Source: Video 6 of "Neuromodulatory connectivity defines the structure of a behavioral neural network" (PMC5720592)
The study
The authors map which neurons carry receptors for the hormones ETH, Bursicon and CCAP, and test what these neurons do in pupal ecdysis, the series of abdominal movements a fly pupa makes when it moults. Rk is the Bursicon receptor.

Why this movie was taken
It is part of the description of calcium activity in Rk-expressing neurons of the ventral nerve cord (VNC-Rk neurons) after ETH1 peptide. The nervous system was excised from a pupa about 2 h before ecdysis, mounted dorsal side up, and given 600 nM ETH1 after a 5 min baseline. Rk-Gal4 drives two copies of UAS-GCaMP6s, a sensor brighter when calcium rises. One confocal plane with a wide-open pinhole (150 µm optical section, 20X objective), about 1 image per s, played at 50X. The clip comes from the part of the recording the authors call Phase 3. Single panel in false colour; no colour key is given, but blue is probably low and red high. The red arrow was added by the authors; the caption does not explain it. No clock or scale bar; orientation is not labelled.

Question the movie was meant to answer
How is calcium activity in these neurons arranged in space and time during this part of the recording?

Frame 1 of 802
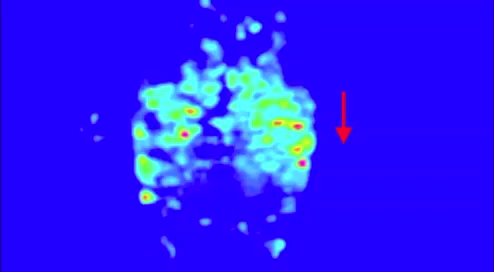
We are looking at an excised pupal nervous system, in which Rk neurons of the ventral nerve cord carry the receptor for Bursicon. In the intact animal, endocrine Inka cells release ETH, which excites neurons bearing its receptor, including CCAP-expressing cells. Some of these secrete Bursicon, which acts through Rk to help run the ecdysis motor programme. Here ETH1 peptide replaces the Inka cells, and with muscles and body wall gone, any pattern must be generated by the nervous tissue without movement feedback. The experiment asks how calcium activity is arranged among the Rk neurons in Phase 3, after the peptide has acted.

Many Rk neurons already show GCaMP6s signal, forming two broad lateral populations on either side of a weaker midline. A few compact, probably soma-sized foci are much stronger, and they do not match precisely between the two sides, so calcium is uneven across the population. One image cannot separate active firing from differences in sensor expression, and the thick optical section merges cells at different depths. The authors' arrow runs parallel to the midline; it may mark the direction in which activity travels, but no travel can be seen yet.

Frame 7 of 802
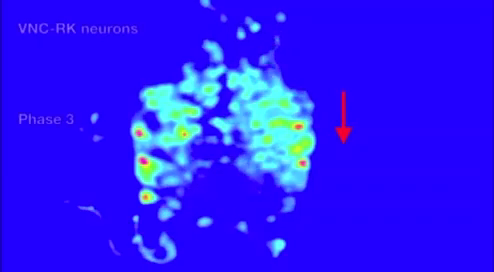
The Rk neurons are changing their calcium individually, and activity is shifting between cells and between the two sides. Two probable somata on the lateral edge of one half of the cord climb steadily and together to near the top of the scale, while a more medial pair on the same side fades. Across the midline, two strong foci drop, two lateral ones persist, and the general signal weakens slightly. GCaMP expression cannot change this fast, so part of the unevenness seen earlier is real calcium dynamics.

Beyond one corner of the cord, a curved process fills in and then thinner strands appear. These are probably axons in nerve roots, where calcium entry during spiking would brighten the sensor; their order may only reflect thinner fibres crossing the display threshold later.

Because one side gains as the other weakens, left-right alternation is possible, but one shift cannot establish it. The paired lateral cells rise simultaneously, giving no sign yet of a wave along the arrow.

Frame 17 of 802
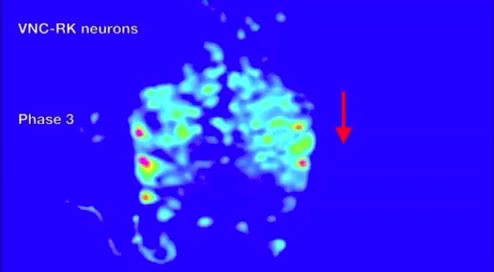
The Rk population is settling, with calcium falling in many cells on both sides while a few lateral cells hold theirs. The medial cell that still had a strong core loses it early, and patches toward the arrow's tail weaken gradually in both halves. The thin process at that end, on the arrow's side, drops below the display threshold, and so do some small profiles beyond the cord. These cells are probably firing less while pumps clear calcium; GCaMP6s's slow decay would smooth the fall.

The paired lateral somata opposite the arrow stay near the top of the scale, and the one farther along spreads slightly, suggesting sustained calcium entry. Across the midline, one lateral focus weakens modestly and its neighbour persists. Shared decline weakens the left-right alternation suggested earlier. The loss near the arrow's tail could be the trailing side of a wave, but no clear gain follows farther along, so a general decline between bouts fits equally well.

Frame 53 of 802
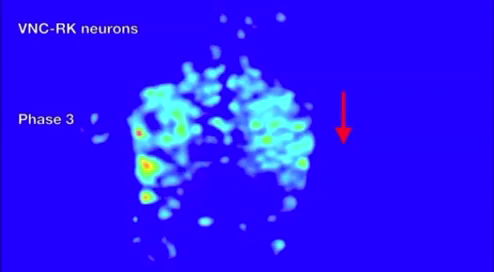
The Rk population is moving into a lull: the cells that had held high calcium now lose it in both halves of the cord. On the arrow's side, the lateral focus nearer the arrow's tail fades first, while the one farther along stays near the top of the scale, then drops quickly. Opposite, the paired somata decline later and less completely, and the one nearer the tail keeps the stronger core. Medial cells on both sides hold a moderate level, so bleaching or focus drift is unlikely to explain the selective loss. Reduced spiking, with calcium being pumped out, probably does.

The root processes fade too. The thin strands disappear before the thicker curved process breaks into fragments, which fits a display-threshold effect on weakening axons.

The two sides lose calcium in different orders and no region gains clearly, so this looks more like the end of a bout than a wave's trailing edge. The joint decline also argues further against left-right alternation here.

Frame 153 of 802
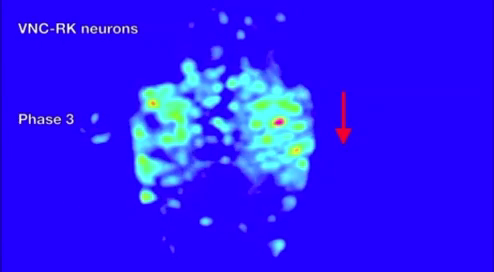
The lull gives way to a new bout, carried by a different set of Rk neurons. The lateral somata opposite the arrow first keep losing calcium. Then a medial cell on the arrow's side begins to rise and climbs rapidly to the top of the scale. A more lateral neighbour farther along joins it, as does a lateral cell across the midline, nearer the arrow's tail. The pair member nearer the tail then flares briefly, around frame 131, while its partner stays moderate. The three new cells dip together just after this flare and recover together as it fades. A small profile beyond the pair, probably another Rk soma, also regains calcium. Such selective, shared changes on both sides suggest common synaptic drive to each group, with the two groups partly taking turns, rather than focus drift. A hormone-induced rhythm within each cell remains possible.

The thin process at the arrow's tail end, on its side, reappears faintly as the bout resumes, consistent with renewed axonal spiking.

Strong activity now sits nearer the arrow's tail than in the previous bout. That could be the start of a wave along the arrow, but the near-simultaneous rise at different levels does not yet show travel. Rises in both halves again weigh against strict left-right alternation.

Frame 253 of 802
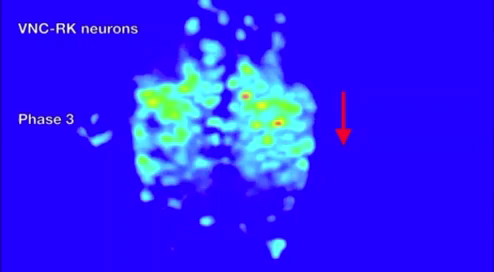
The Rk network makes a brief switch between cell groups, then recruits a broad population at the arrow's tail. First, the paired lateral somata opposite the arrow fire up together while the medial cell on the arrow's side and the lateral cell nearer the tail dip. The curved root process beyond that corner reappears and fades with the pair, as in the first bout, suggesting that these are its parent neurons or share their drive. As the medial cell rises again, a lateral soma beyond the arrowhead's level flares for a few frames, just ahead of a partial recovery in the pair member nearer the tail. The two groups are therefore not strictly alternating, and distant cells in opposite halves can fire almost together.

Late in the interval, calcium rises in both halves toward the arrow's tail: a new medial soma reaches a high level, neighbouring tissue fills in, and processes or cells beyond that end strengthen. Most of this rise falls in one step between neighbouring frames, which may partly come from the file, so its speed is uncertain. Cells farther along gain little or weaken, arguing against a global focus or gain change. This is a better candidate for the start of a bilateral wave than the few cells in the previous bout, probably through common synaptic drive, but travel remains unseen.

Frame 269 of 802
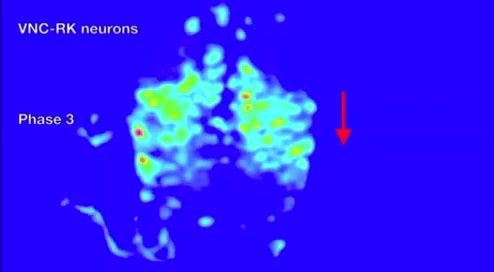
The Rk network is shifting its activity along the arrow, the first clear hint of travel in the cord. The tissue recruited at the arrow's tail is already losing calcium, as thin processes there sink below the display threshold. The medial cell on the arrow's side that opened the earlier bouts, level with the arrow's middle, then loses its strong core, while its lateral neighbour farther along brightens. Opposite, the paired lateral somata climb late and steeply, with the one nearer the tail rising first and higher. That order fits sequential drive passing along both halves, although the medial soma at the tail stays strong and a neighbour beside it joins late, so the whole population is not moving as one front.

The root process reappears just before the pair peaks, then fills in along with its finer branches. This repeated coupling strengthens the idea that they share drive or are parent and axon. Thin axons may lead because calcium rises faster in their small volume than in somata.

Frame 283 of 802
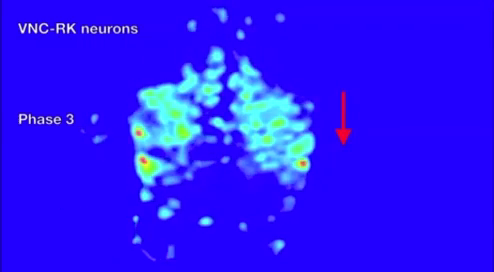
The Rk network carries the bout farther along the arrow while the tail-end cells shut down, which strengthens the case for travel. The paired lateral somata opposite the arrow peak together, then decline, the one nearer the tail slightly more. On the arrow's side, a third medial cell briefly joins the two strong ones near the tail, then all three drop abruptly together. Only after that does a lateral soma just beyond the arrowhead's level climb from moderate to near the top of the scale. The medial holdout noted earlier has therefore gone quiet too.

This late soma lies at about the same level as the farther member of the opposite pair, so it may be its counterpart, driven with a delay. The wave, if it is one, would then be staggered between the halves.

The root process and a diffuse, probably neuropil, signal nearby collapse before the paired somata fade much, as expected if thin neurites clear calcium faster or cross the display threshold sooner.

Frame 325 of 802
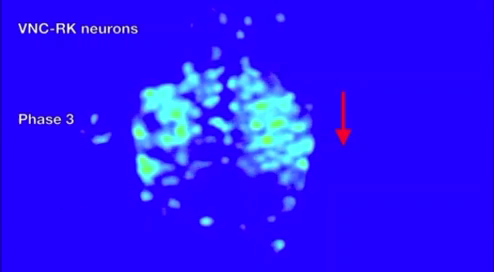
The Rk network ends this bout and drops into another lull. Opposite the arrow, the farther member of the lateral pair loses its strong core first. A more medial soma, level with the pair member nearer the arrow's tail, then flares briefly to a high level. It falls back as that pair member fades, and the late lateral soma on the arrow's side drops at about the same time. As these collapse, an outer cell near the level of the arrow's middle on that side rises moderately and fades again. A nearly flat plateau at moderate calcium follows, probably basal activity after a shared burst of drive has stopped.

The late recruits lie no farther along than cells already active, and the farther pair member declines before the nearer one. Neither fits a single front running along the arrow, so the travel suggested earlier may be sequential recruitment of subsets.

The root processes fall below the display threshold during the collapse, again with the pair. Several medial cells on the arrow's side keep moderate calcium, so this is not a general loss of focus.

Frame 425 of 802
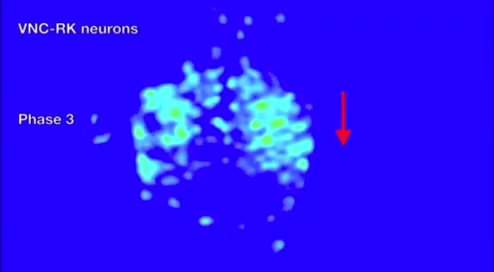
The Rk network runs another short bout that largely repeats the opening of the last one, then falls back to a similar plateau. The medial cell on the arrow's side and its lateral neighbour farther along rise together, and the tail-end lateral cell across the midline joins just after. All three then dip while the pair member nearer the tail flares, and recover as it fades; the medial cell stays at a high level throughout. Reuse of the same cells in similar order suggests a wired circuit motif rather than independently drifting cell rhythms.

The farther pair member rises only modestly, as does the late lateral soma opposite it, which supports their being counterparts. The alternation is thus between cell groups, not sides.

No root process fills in this time. The pair's weaker, briefer drive may leave axonal calcium below threshold, or their coupling is looser than I suggested. Broad tail-end recruitment and onward travel are also missing, so this motif can run without a wave.

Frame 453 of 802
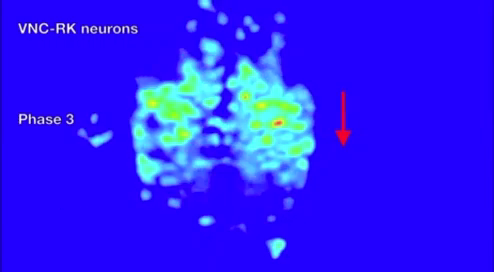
The Rk network restarts the same circuit motif and this time expands it into broad recruitment at the arrow's tail, as it did in the bout before last. The medial cell on the arrow's side, its lateral neighbour farther along and the tail-end lateral cell across the midline rise almost together. Only when they are at or near their peaks does the thin process beyond the tail end, on the arrow's side, strengthen. Opposite, the medial soma that flared at the end of the earlier travelling bout brightens for a few frames just before the surge, so its firing is not tied to a bout's end. A surge follows in both halves: the medial tail-end soma lights up again, surrounding tissue fills in, and processes or cells beyond that end brighten. Most of it appears in a single step between neighbouring frames, so its true speed is uncertain.

The three leading cells dip slightly during the surge, which argues against a uniform gain or focus change. Repetition of this order suggests that the leading group helps trigger the tail-end population, or that shared drive reaches it later.

Weaker signal also spreads near the midline and toward the far end, perhaps in neuropil, so recruitment is not confined to the tail. The paired lateral somata remain moderate, so onward travel is not yet visible.

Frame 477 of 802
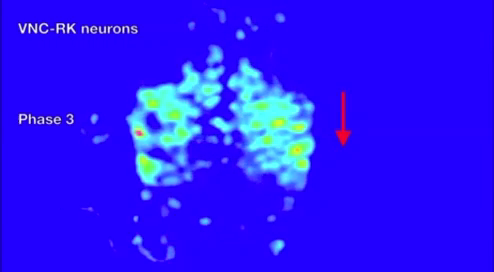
The Rk network again passes its activity along the arrow, repeating the earlier sequence and making ordered travel much more convincing. The medial tail-end soma peaks briefly and fades, the tail-end lateral cell opposite peaks slightly later, and tissue and processes beyond that end dim. The lateral neighbour farther along on the arrow's side then climbs as the strong medial cell beside it finally drops. Opposite, the pair member nearer the tail rises steeply to the top of the scale, and its farther partner follows. The late lateral soma on the arrow's side now rises almost with that partner, supporting their being counterparts and reducing the earlier stagger between halves.

Gains ahead and losses behind cannot come from a uniform brightness change. Successive segmental circuits probably recruit one another, or shared drive reaches them with graded delays.

The root process returns as fragments just as the pair starts its steep rise, restoring the coupling I doubted after the short bout.

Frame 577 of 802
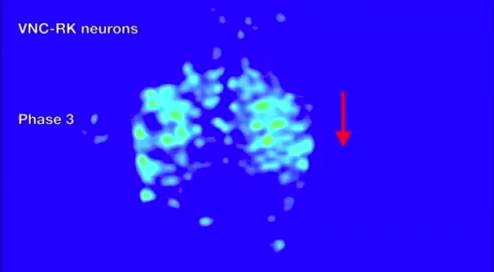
The Rk network completes its travelling bout, falls back to the plateau, then runs the short motif again without broad tail-end recruitment. Opposite the arrow, the pair member nearer the tail fades first while its farther partner keeps its moderate rise for longer. The late lateral soma on the arrow's side climbs further, and the medial soma level with the nearer pair member flares again, more weakly. As these fall, the small profile beyond the pair, which stayed dark throughout the first travelling bout, reaches its peak. Losing activity nearer the tail first and ending farther along fits travel better than the previous travelling bout's shutdown did.

After the lull, the medial cell on the arrow's side rises together with its lateral neighbour and the tail-end lateral cell opposite, no longer ahead of them. The nearer pair member flares as the medial cell declines, and a root strand briefly returns. The far profile rises too, though the farther pair member stays moderate. Shared drive could therefore reach it directly, without a strict cell-to-cell chain.

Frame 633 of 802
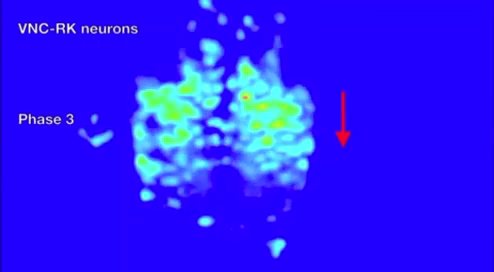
The Rk network runs the familiar motif once more, then recruits the tail-end population as it did before the last travelling bout. The tail-end lateral cell opposite the arrow rises first this time, and the medial cell on the arrow's side and its lateral neighbour follow, the medial cell reaching a high level. The small profile beyond the lateral pair brightens briefly as they peak and decline. This time all three motif cells fall back before the surge, as midline profiles beyond the tail strengthen. Calcium then rises in both halves over about ten frames: the medial tail-end soma lights up, surrounding tissue fills in, and the processes beyond spread.

The surge therefore does not need the motif cells to be at their peak, which weakens my suggestion that they trigger it directly. Slowly building excitation, or shared drive arriving separately, fits better.

Fainter signal appears at the far end near the midline, probably in neuropil, and outlying profiles strengthen, including a short process lateral to the half opposite the arrow. The paired lateral somata stay moderate and the profile beyond them weakens, so this is not a uniform gain change. Travel along the arrow has not yet followed.

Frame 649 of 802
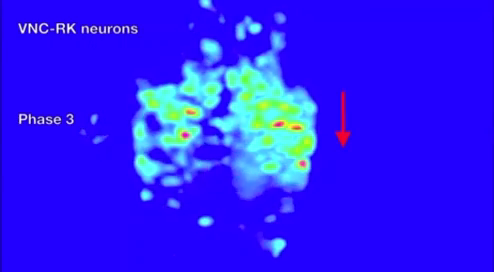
The Rk network now carries activity along the arrow, most clearly in the half beside it. As the medial tail-end soma loses its strong core, the medial cell that takes part in every motif, level with the arrow's middle, surges again. An outer neighbour follows, and the late lateral soma beyond the arrowhead then jumps to a high level. Diffuse calcium, probably in neuropil, spreads toward the far end of that half. Sequential drive to successive circuits could produce this order, although several medial tail-end cells stay active or strengthen.

The opposite half is recruited differently. Two medial somata fire up, including the one that has flared both at the end of a travelling bout and just before a surge, so its place in the sequence is flexible. The paired lateral somata stay moderate and the root process at that corner stays dark, keeping that coupling intact. The short process lateral to this half, which filled in with the tail-end surge, shrinks to fragments as the surge passes, so it probably belongs to the tail-end population rather than to the pair. The late soma has not yet been joined by its proposed counterpart, so the two halves may receive partly independent drive, unless the pair is simply delayed.

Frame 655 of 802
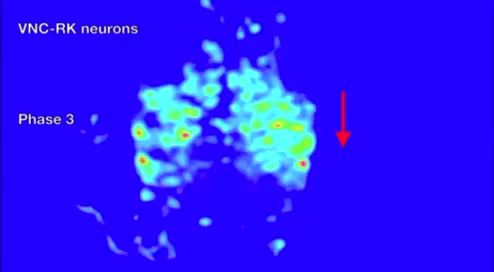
The Rk network now recruits the delayed half: the paired lateral somata opposite the arrow climb steeply and almost together, while the late lateral soma beyond the arrowhead stays strong. The pair was therefore delayed rather than left out. In the first travelling bout the pair led and this soma followed, so the lead has switched sides. The two halves probably share a drive but are only loosely coupled in timing.

Behind them, calcium falls in tail-end tissue on both sides, more on the arrow's side, and the medial cell level with the arrow's middle and its outer neighbour weaken. Loss behind and gain ahead again favour travel. Diffuse, probably neuropil, calcium at the far end of the arrow's side is lost while its soma stays high. Much of this change, and of the pair's first rise, falls in one step between neighbouring frames across the whole picture, so it cannot show how fast neurites clear calcium.

The root process and its branches reappear while the pair is still at moderate levels, then strengthen with it, so their coupling holds.

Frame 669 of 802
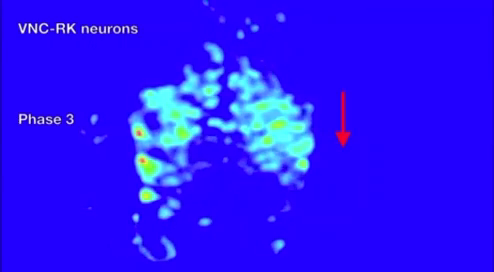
The Rk network carries the bout to its far end in the half opposite the arrow while the arrow's side shuts down. The late lateral soma beyond the arrowhead and the medial cell level with the arrow's middle lose calcium together, in step with the medial soma across the midline. The lateral neighbours on the arrow's side then fade more gradually. The paired lateral somata stay at a high level, tissue beside the farther one strengthens, and the small profile beyond them rises quickly and holds. As in the previous travelling bout, this profile joins late, so outlasting activity at the far end again supports travel. The arrow's side, which led this time, also finishes first, consistent with loosely timed halves.

The long root process disappears while the pair remains strong, but the hooked branch near it persists. They may therefore belong to different axons, although faster clearance or the display threshold could explain the long process's loss.

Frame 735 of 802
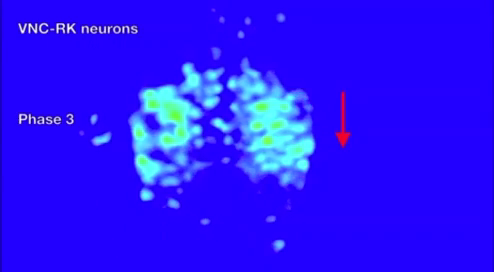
The Rk network finishes the third travelling bout, settles into another lull, and then begins to load calcium again nearer the arrow's tail. Opposite the arrow, the farther member of the lateral pair loses its strongest core first, but the nearer one then drops more sharply. The profile beyond them holds until both are falling, then declines to a low level. Activity again ends last at the far end, although the pair itself does not shut down in strict order.

The hooked root branch fades as the pair's cores collapse. Its persistence was therefore probably slower loss of a stronger signal, so separate axons are no longer needed to explain it.

After a flat plateau, the tail-end lateral cell opposite the arrow and a medial neighbour rise moderately, with a smaller gain in a medial cell on the arrow's side. The far profile stays low, so this is selective, probably returning synaptic drive. It could open another motif, but the usual leader has not surged.

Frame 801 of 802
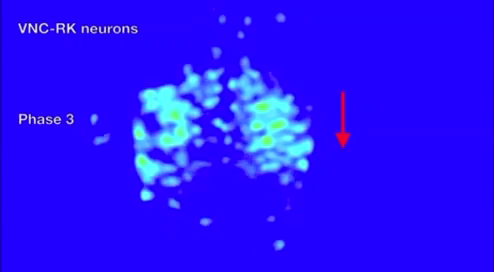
The Rk network completes the motif that was loading, and the medial cell on the arrow's side surges last: it peaks only after the tail-end lateral cell opposite and, more weakly, its own lateral neighbour are already up. It therefore does not always start the motif, which fits shared drive better than a fixed pacemaker cell. As these fall, the pair member nearer the tail flares opposite the arrow and a thin root strand briefly appears, keeping their coupling. The far profile brightens with it but peaks slightly later, while the farther pair member stays moderate. Even this short bout thus ends at the far end, skipping a cell, which favours graded, shared drive over a strict cell-to-cell chain. All then fall to a plateau.

Broad tail-end recruitment is again missing. Each of the three travelling bouts that ran in full in this clip has been followed by a short motif, so the circuit probably needs to recover excitability before it can recruit the wider population. Phase 3 here is therefore recurring, loosely bilateral bouts, only some travelling along the arrow, generated without movement feedback.

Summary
Rk neurons in the isolated cord generate recurring, ordered calcium bouts without muscles or movement feedback. The movie does not show how ETH produces them. ETH probably acts on upstream neurons, including Bursicon-releasing cells, while shared synaptic drive sets each bout's order.

Times are movie frames, because the playback frame rate is not given. Bouts open with three cells that rise within a few frames of one another; the medial one is ahead at first but last by the end of the clip, so it is not a fixed leader. Full bouts then recruit tail-end tissue on both sides (about frames 251, 453 and 631), and activity shifts along the arrow (269–283, 477 and 649–669) before collapsing to a plateau. Frame 1 closely resembles frames 649–653, and the paired lateral somata rise next in both cases, so the clip probably opens partway through a similar bout, which revises my early doubts about travel. A long run of motifs without tail-end recruitment fills frames 80–245, with the pair flaring at 131, 183 and 221. Later short motifs are single (about 340–410, 540–577 and 735–785). The level between bouts drifts slowly down, by about a tenth of the colour index from 425 to 801, from bleaching or waning drive.

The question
The movie answers this partly. In space, activity is bilateral but uneven, with a reproducible set of somata, diffuse probable neuropil and processes outside the cord. In time, it comes as bouts separated by lulls, with full and short bouts roughly alternating in the later two thirds. In full bouts, activity shifts along the arrow: the tail end leads, cells farther along follow, and a far profile finishes last in two of them (about 505 and 670–700) but stays dark in the first. The front is imperfect, because some medial cells stay active and the halves are staggered.

The paper's other movies help. In the Phase 2 movie the two halves alternate, whereas here they rise and fall together (correlation 0.77 without delay, against −0.24). The authors' arrows point across the midline in Phase 2 and the opposite way along the cord in Phase 1, so the arrow here very probably marks travel. In intact pupae, Phase 1 waves run forward, and Phase 3 contractions run backward and become bilaterally symmetric [PMC8331185]. If the cord follows the body, the arrow points toward the posterior, but the clip does not label orientation, segments or behaviour.

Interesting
1. Full bouts may be quickening. The lateral pair rises steeply near frames 5, 267, 471 and 655, giving intervals of about 262, 204 and 184 frames. Excitability could be building, but the nearer pair member's peak tends to weaken over the same bouts. Confidence is low, with only three intervals; longer recordings at several ETH1 doses would test it.

2. The two halves are loosely coupled. The pair opposite the arrow leads its proposed counterpart by 12–16 frames in the first full bout, by 2–8 in the second, and lags by about 6 in the third. Each half may contain its own pattern generator. I am fairly confident about the stagger, less about the cause. Cutting midline connections or silencing one half would test it.

3. Two processes outside the cord follow different groups. A root process usually brightens with the lateral pair (7, 183, 269, 477, 655), while a short process lateral to the same half brightens with tail-end tissue (251, 453, 631) and fades as activity moves on. These may be axons of motor or neurosecretory neurons leaving the cord. Confidence is moderate for shared activity and low for identity; single-cell labelling, vGlut or peptide staining, and nerve recordings would test it.

